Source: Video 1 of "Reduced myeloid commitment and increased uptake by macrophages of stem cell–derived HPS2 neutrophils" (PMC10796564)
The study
The authors differentiate human induced pluripotent stem cells (iPSCs) into neutrophils, using a line from a patient with Hermansky-Pudlak syndrome type 2 (AP3B1 mutations, with neutropenia) and a healthy-donor line, to study neutrophil development.

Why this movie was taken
It is the healthy-donor (WT-30) condition of a co-culture experiment; a companion movie shows the patient line. WT-30 iPSC-derived cells at day 25 of culture (day 3 of the subculture phase) were labelled with CellTracker Red (red) and added 3:1 to unstained macrophages grown from healthy-donor blood monocytes with M-CSF. Single panel, widefield live imaging at 40x, 37°C, red over a grey image that appears to be transmitted light. Imaging began within 5 min of mixing. The caption gives 180 min of co-culture; a figure legend gives one image per minute for 2 h. The file has 305 frames and no printed clock, so the frame interval is uncertain. Scale bar 25 µm.

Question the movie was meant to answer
How do the red cells and the unstained macrophages behave, separately and towards each other, during co-culture?

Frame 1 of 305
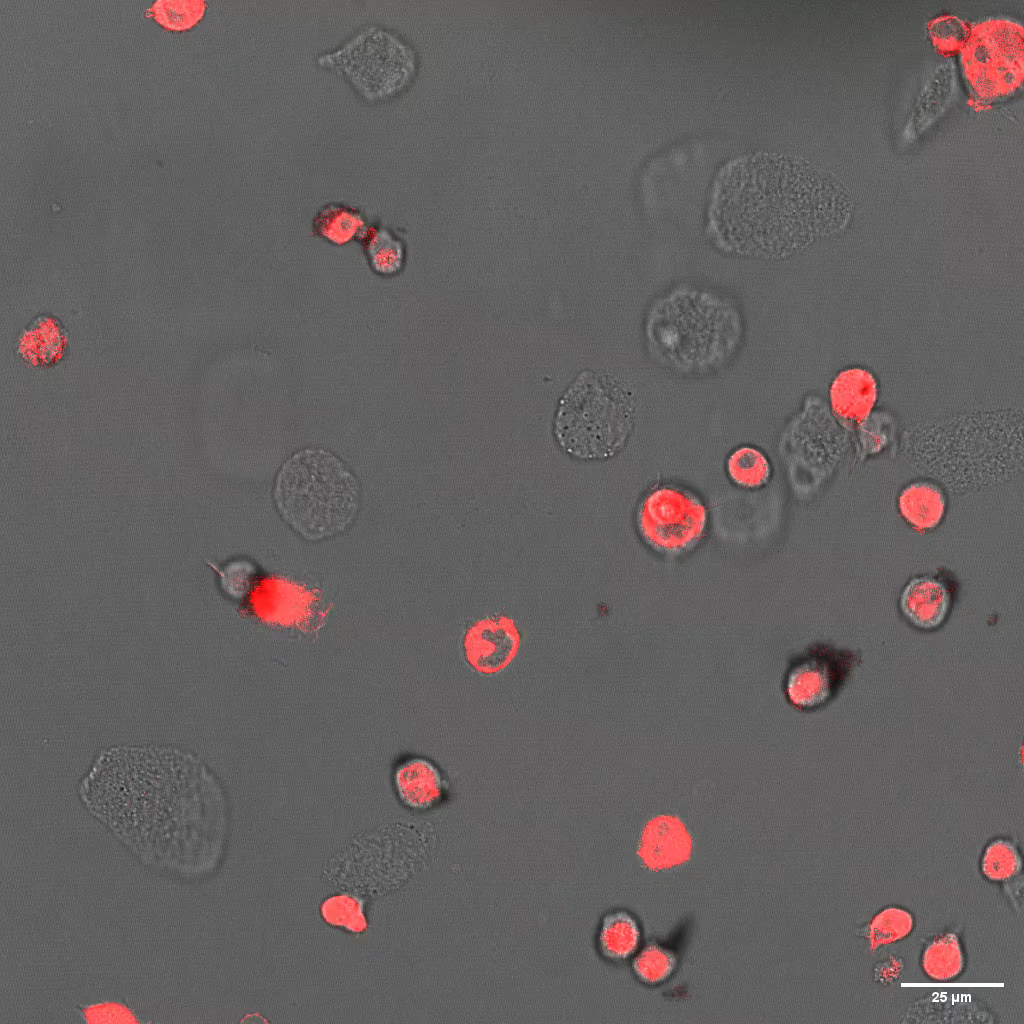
The system pairs two phagocyte types that normally meet at the end of a neutrophil's short life. Neutrophils crawl quickly by actin-driven protrusion. As they age or die they expose signals such as phosphatidylserine, and macrophages engulf them (efferocytosis). CellTracker Red is trapped in the cytoplasm of the iPSC-derived cells, so the dye reports their shape and movement, and its appearance inside an unstained macrophage would suggest uptake. The experiment asks whether healthy-donor cells migrate, and whether macrophages ignore, touch or eat them.

At the start, the two populations are mostly separate. The macrophages are adherent and spread, often 20–35 µm across, with granular cytoplasm and some vacuoles. The labelled cells are mostly 10–15 µm and mixed in state. Some are round and refractile, probably still settling; others have flattened and put out fine, ragged protrusions. One excludes dye from a curved, indented nucleus, consistent with a late-stage neutrophil, while a much larger labelled cell suggests that the culture is not uniform. A few labelled cells already touch macrophages, but none is clearly inside one. Small labelled fragments and ragged cells may mean that some are already damaged or dying. A single frame cannot yet show who is moving.

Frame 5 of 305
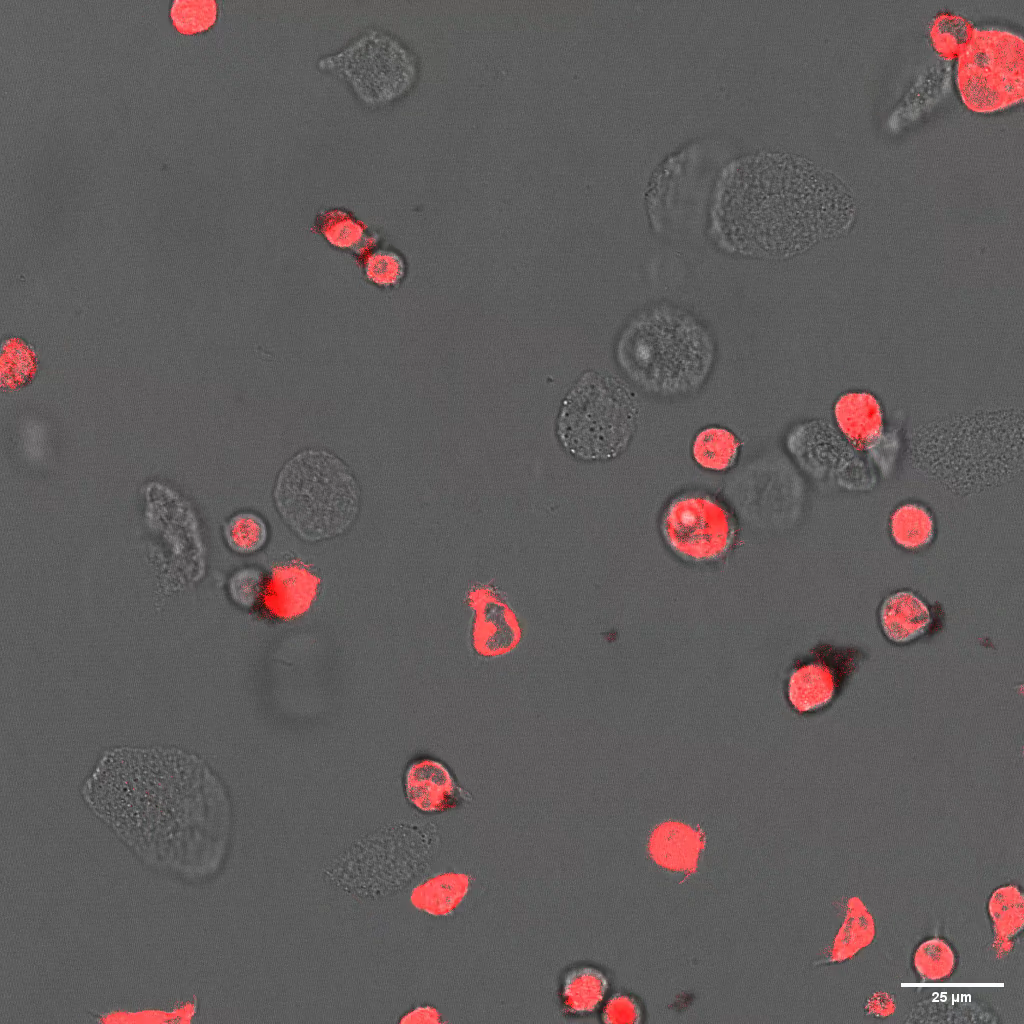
The labelled cells are beginning to adhere, polarise and crawl, while the well-spread macrophages barely move. One labelled cell leaves its contact with a macrophage and travels along that cell's border, about 24 µm net in four intervals. At 35–60 s per frame, that is roughly 6–10 µm/min, a typical neutrophil crawling speed. The cell with the indented nucleus stretches and extends a ragged front, its nucleus elongating with it, probably through actin-driven protrusion at the front and myosin contraction behind. This weakens the earlier suggestion that ragged edges mean damage, at least for this cell.

Settling is still under way. A round labelled cell and an unstained macrophage come into focus beside an already attached macrophage. Other round cells shift without a clear front, so drift or rolling could explain their displacement.

One macrophage contracts and reshapes while a labelled cell stays close to it, but no uptake is visible: contact alone has not triggered engulfment.

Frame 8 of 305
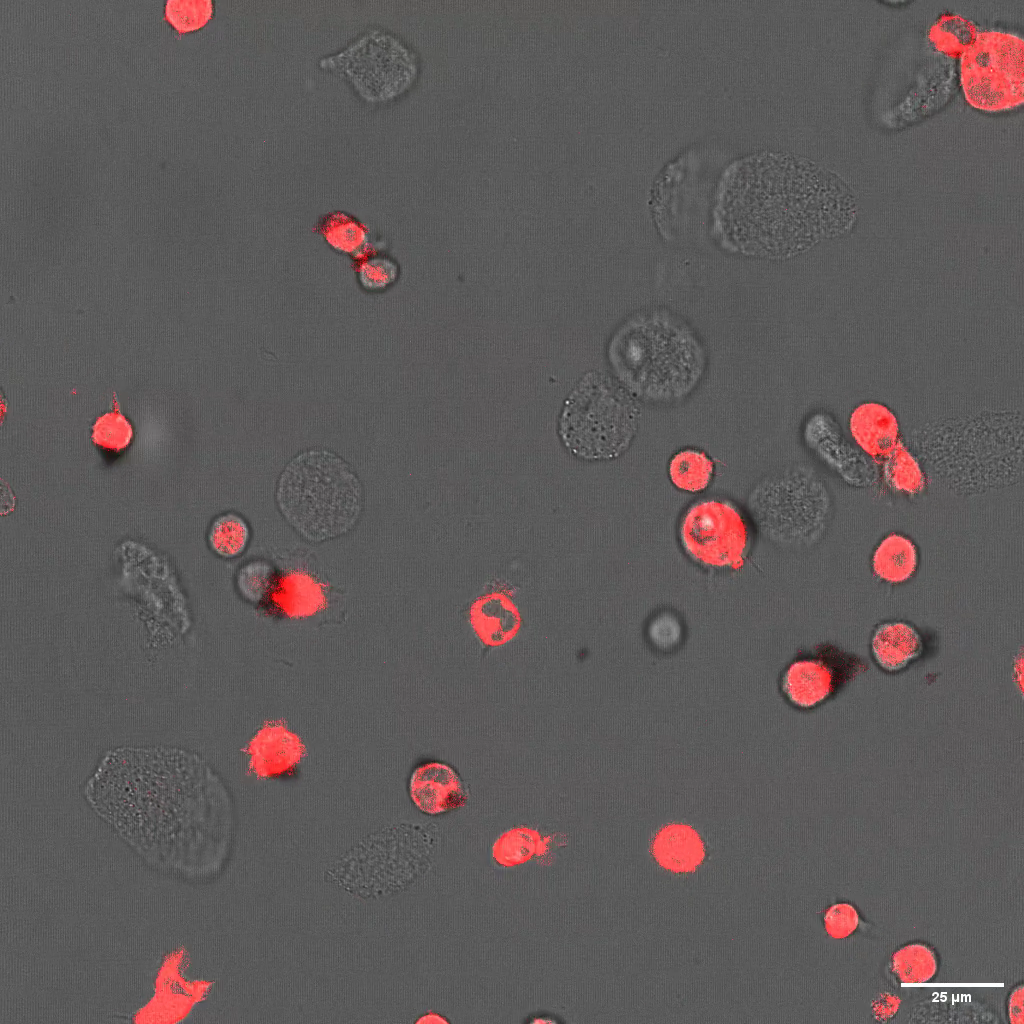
The labelled cells are settling, adhering and breaking contact rather than being captured. One settles into view near the large lower-left macrophage and quickly spreads with a spiky rim, as expected of new adhesion and actin assembly. The cell that was skirting a macrophage now leaves it altogether, covering about 22 µm in three intervals behind a ragged front, so the macrophage neither holds nor eats it.

Motility is intermittent: the cell with the indented nucleus retracts and rounds up in place, its nucleus now bilobed in outline, then puts out a fresh ruffle. Two other labelled cells also withdraw protrusions.

One elongated unstained cell glides steadily about 14 µm, roughly 5–8 µm/min, which corrects my view that all the unstained cells barely move. This is fast for a macrophage, so its identity is uncertain.

Beside the contracting macrophage, a pale cell gains dye signal and then resolves as a separate labelled cell, consistent with settling into focus, not uptake.

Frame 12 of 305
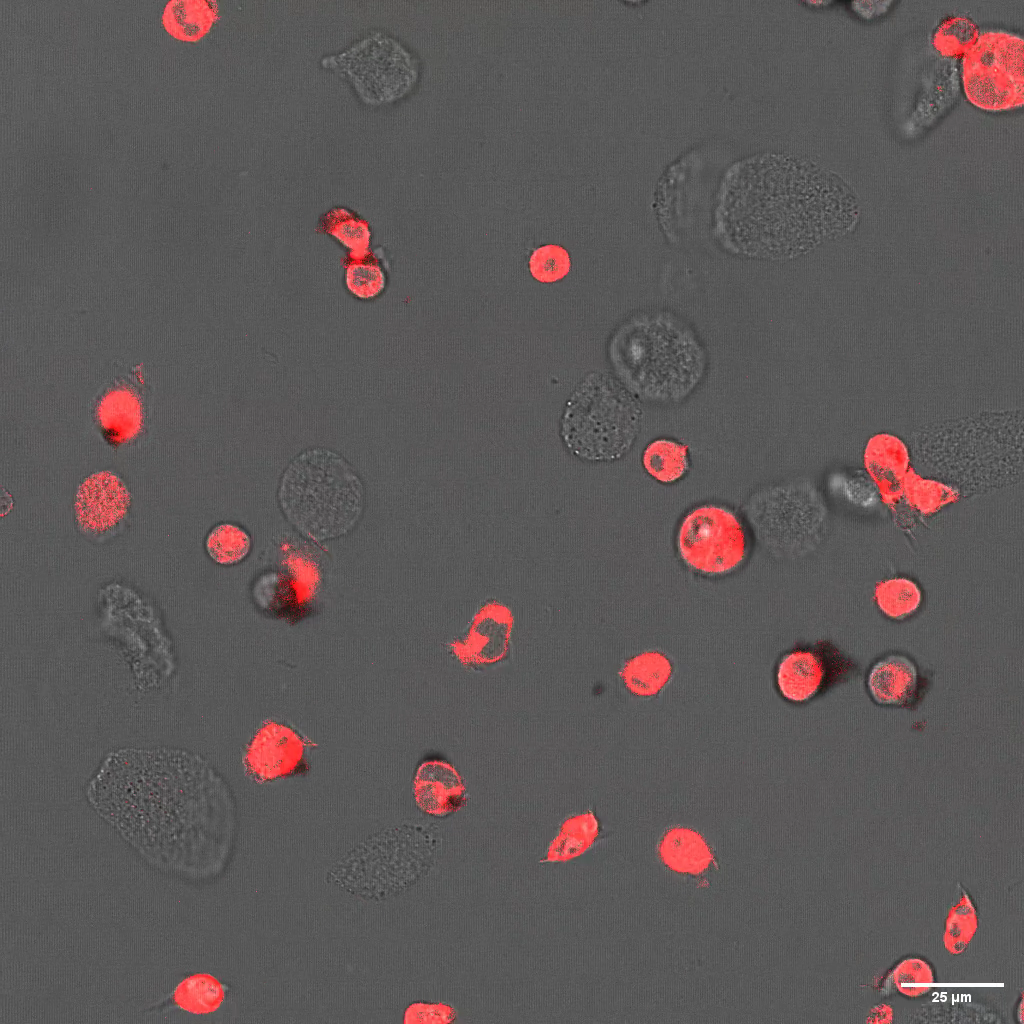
The labelled cells are still landing, and more of them are switching from round and passive to polarised and crawling. Near the lower edge, a round cell elongates and travels about 29 µm in four intervals, roughly 7–12 µm/min at 35–60 s per frame. A neighbour above the lower macrophages surges about 11 µm, then stalls while its protrusions change direction. The cell with the lobed nucleus swings its front round to the opposite side while barely advancing. Without an obvious common direction, this looks like exploratory migration, probably with competing actin fronts, rather than chemotaxis.

At least three pale, blurred cells become labelled as they settle into the focal plane. This supports my reading of the earlier dye gain as settling, and means blurred cells cannot be assumed unstained.

Labelled cells meet macrophages: one extends along a macrophage's border, and another reaches a second macrophage with fine processes. The large macrophages stay spread and nearly stationary, with no visible uptake. A small, elongated unstained cell shortens beside the first contact, perhaps detaching.

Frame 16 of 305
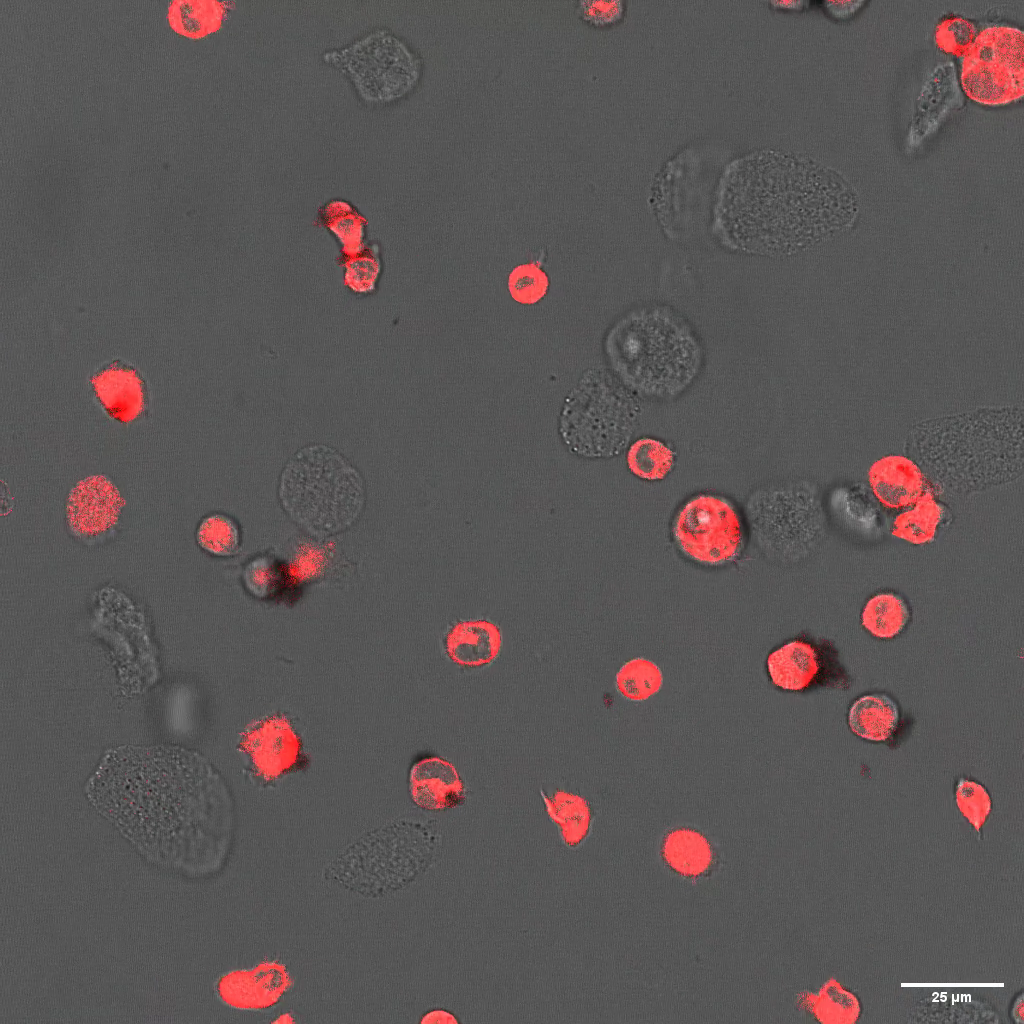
The labelled cells are cycling between crawling and rounding up, and each meeting with a macrophage stays brief or harmless. Two cells migrate persistently. One near the right edge covers about 29 µm in four intervals and ends with a tapered rear, and another advances about 19 µm behind a ragged front, leaving the lower macrophage it had been close to. Meanwhile, the cell with the lobed nucleus withdraws its front and rounds up again. The neighbour with shifting protrusions smooths out without travelling, probably because no single actin front won.

At the right-hand macrophage, the cell stretched along its border retracts, then spreads again on the side away from it, still touching another labelled cell. No uptake is visible. The small unstained cell nearby is rounder but has not left, so detachment remains unproven.

Dye appearing in a pale cell beside a ragged labelled neighbour could look like transfer, but settling into focus remains likelier. Several round cells shift without a front, consistent with drift.

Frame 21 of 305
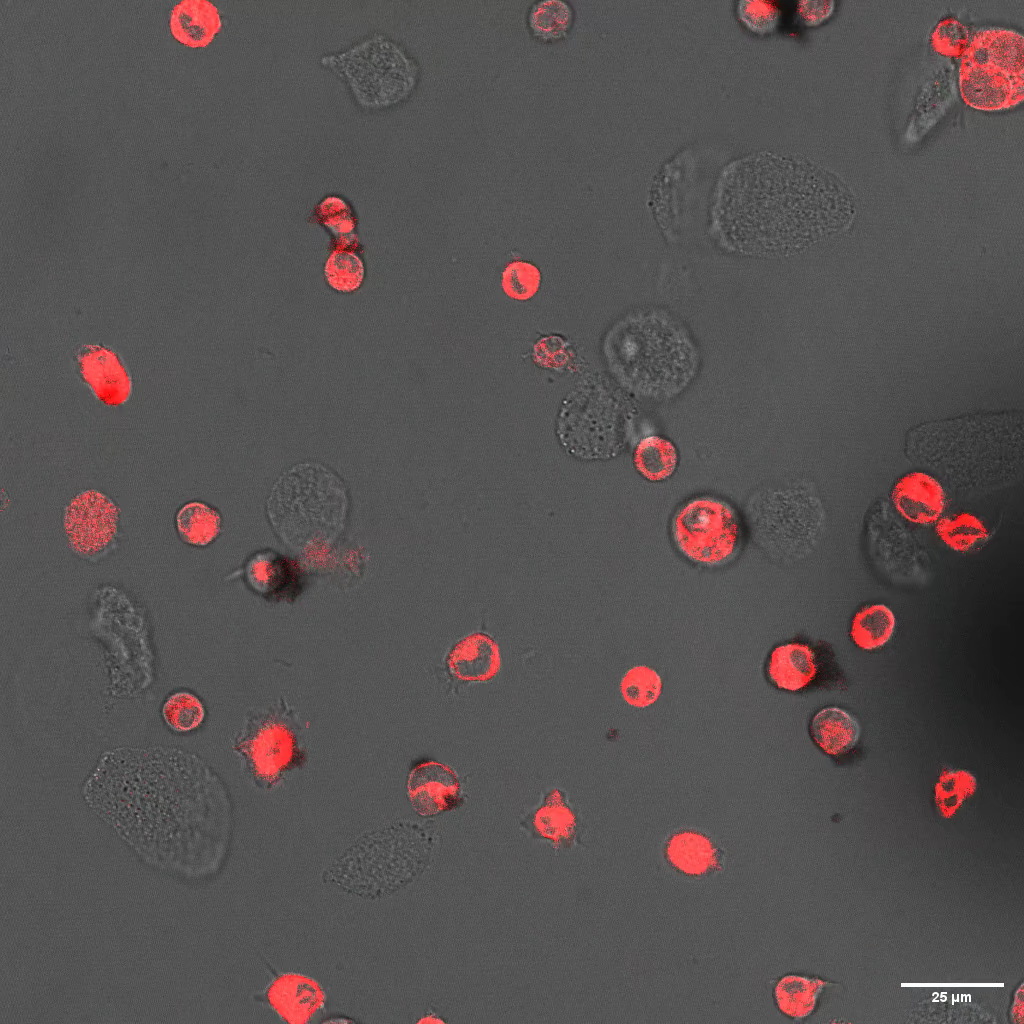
The cells are still arriving and spreading, and the macrophages are not capturing them. Near the touching pair of macrophages, a pale floating cell becomes a sharp labelled cell within one frame, then flattens with fine processes, probably as adhesions form and actin pushes out the edge.

The small unstained cell beside the right-hand macrophage flattens steadily to about 15 × 22 µm. This corrects my detachment guess: its rounding was temporary, and its spreading fits a macrophage-like cell. Its labelled neighbours loosen as the lower one moves about 11 µm away, narrowing as it goes.

The cell near the right edge stretches into a long, bent body, then contracts with little net progress. Its several dye-free compartments could be nuclear lobes or vacuoles.

Beside the left-hand macrophage, the ragged cell's dye abruptly becomes a faint, wider patch in the last interval. The cell may be thinning, leaving focus or losing integrity; the macrophage lies close by, but no enclosed labelled body shows uptake.

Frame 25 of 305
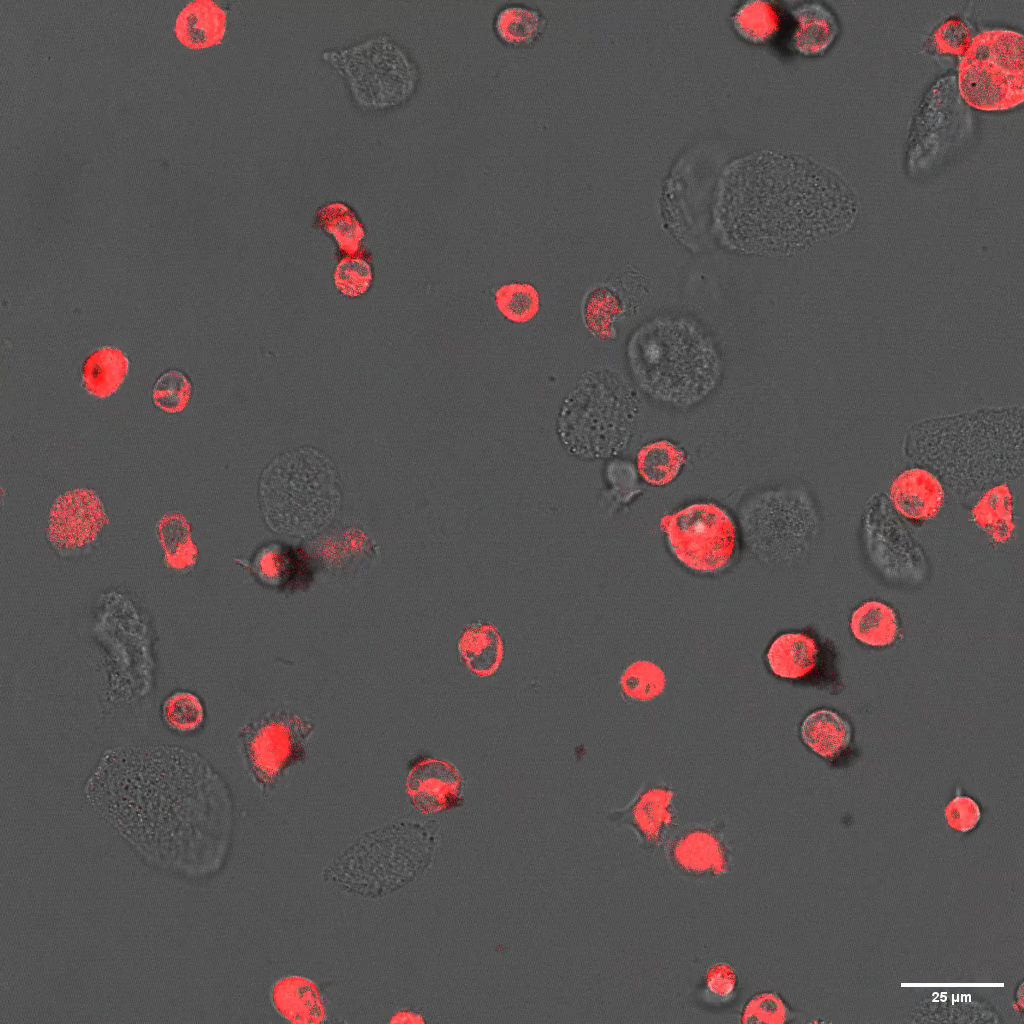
The labelled cells keep exploring and touching macrophages and each other, and they leave freely. A cell near the lower macrophages surges about 24 µm in four intervals, stretching behind a narrow front before broadening beside another labelled cell. At the touching macrophage pair, a faintly labelled cell skirts the upper macrophage and fans out a broad, dye-poor edge, probably a thin lamella holding little cytoplasm. That macrophage moves about 6 µm away from its partner without engulfing it.

By the right-hand macrophage, the two labelled cells separate fully, while one stays rounded at its border. Near the right edge, a cell forms a tapered rear, then rounds up again.

The dye patch beside the left-hand macrophage gathers, then spreads again, so loss of integrity now looks less likely than thinning or focus change. A small pale body with a ragged edge emerges beside the lower macrophage of the pair; it could be a poorly labelled cell. No uptake is visible.

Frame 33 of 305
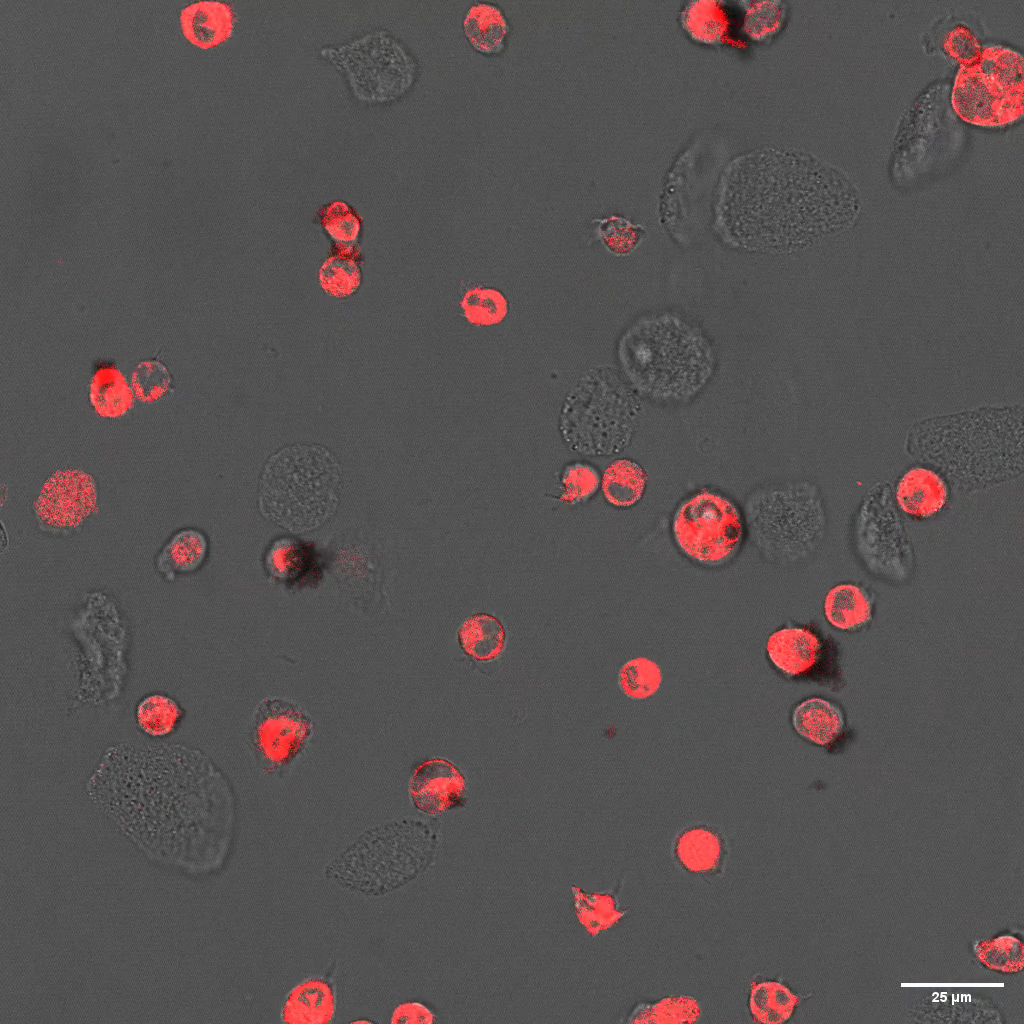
The labelled cells keep switching between crawling and rounding up, and contact with macrophages still does not lead to capture. The pale ragged body below the paired macrophages becomes a clearly labelled cell within one frame, confirming that it was settling into focus. It then stretches away from a labelled neighbour and contracts again. The faintly labelled cell that was skirting the upper macrophage leaves, ending about 18 µm away with fine processes. Near the bottom, one partner crawls roughly 27 µm while the other stays put, so labelled cells also release each other.

The cell with the indented nucleus spreads, then rounds up showing two dye-free lobes, consistent with a flexible, segmented nucleus. The large labelled cell withdraws its bulge and shows a new dye-free pocket, perhaps a vacuole, beside an unchanged macrophage.

Beside the left-hand macrophage, dye thins to almost nothing over a persistent pale, flattened outline. Extreme spreading remains possible, but this reopens loss of membrane integrity. The large macrophages barely move, and no uptake is visible.

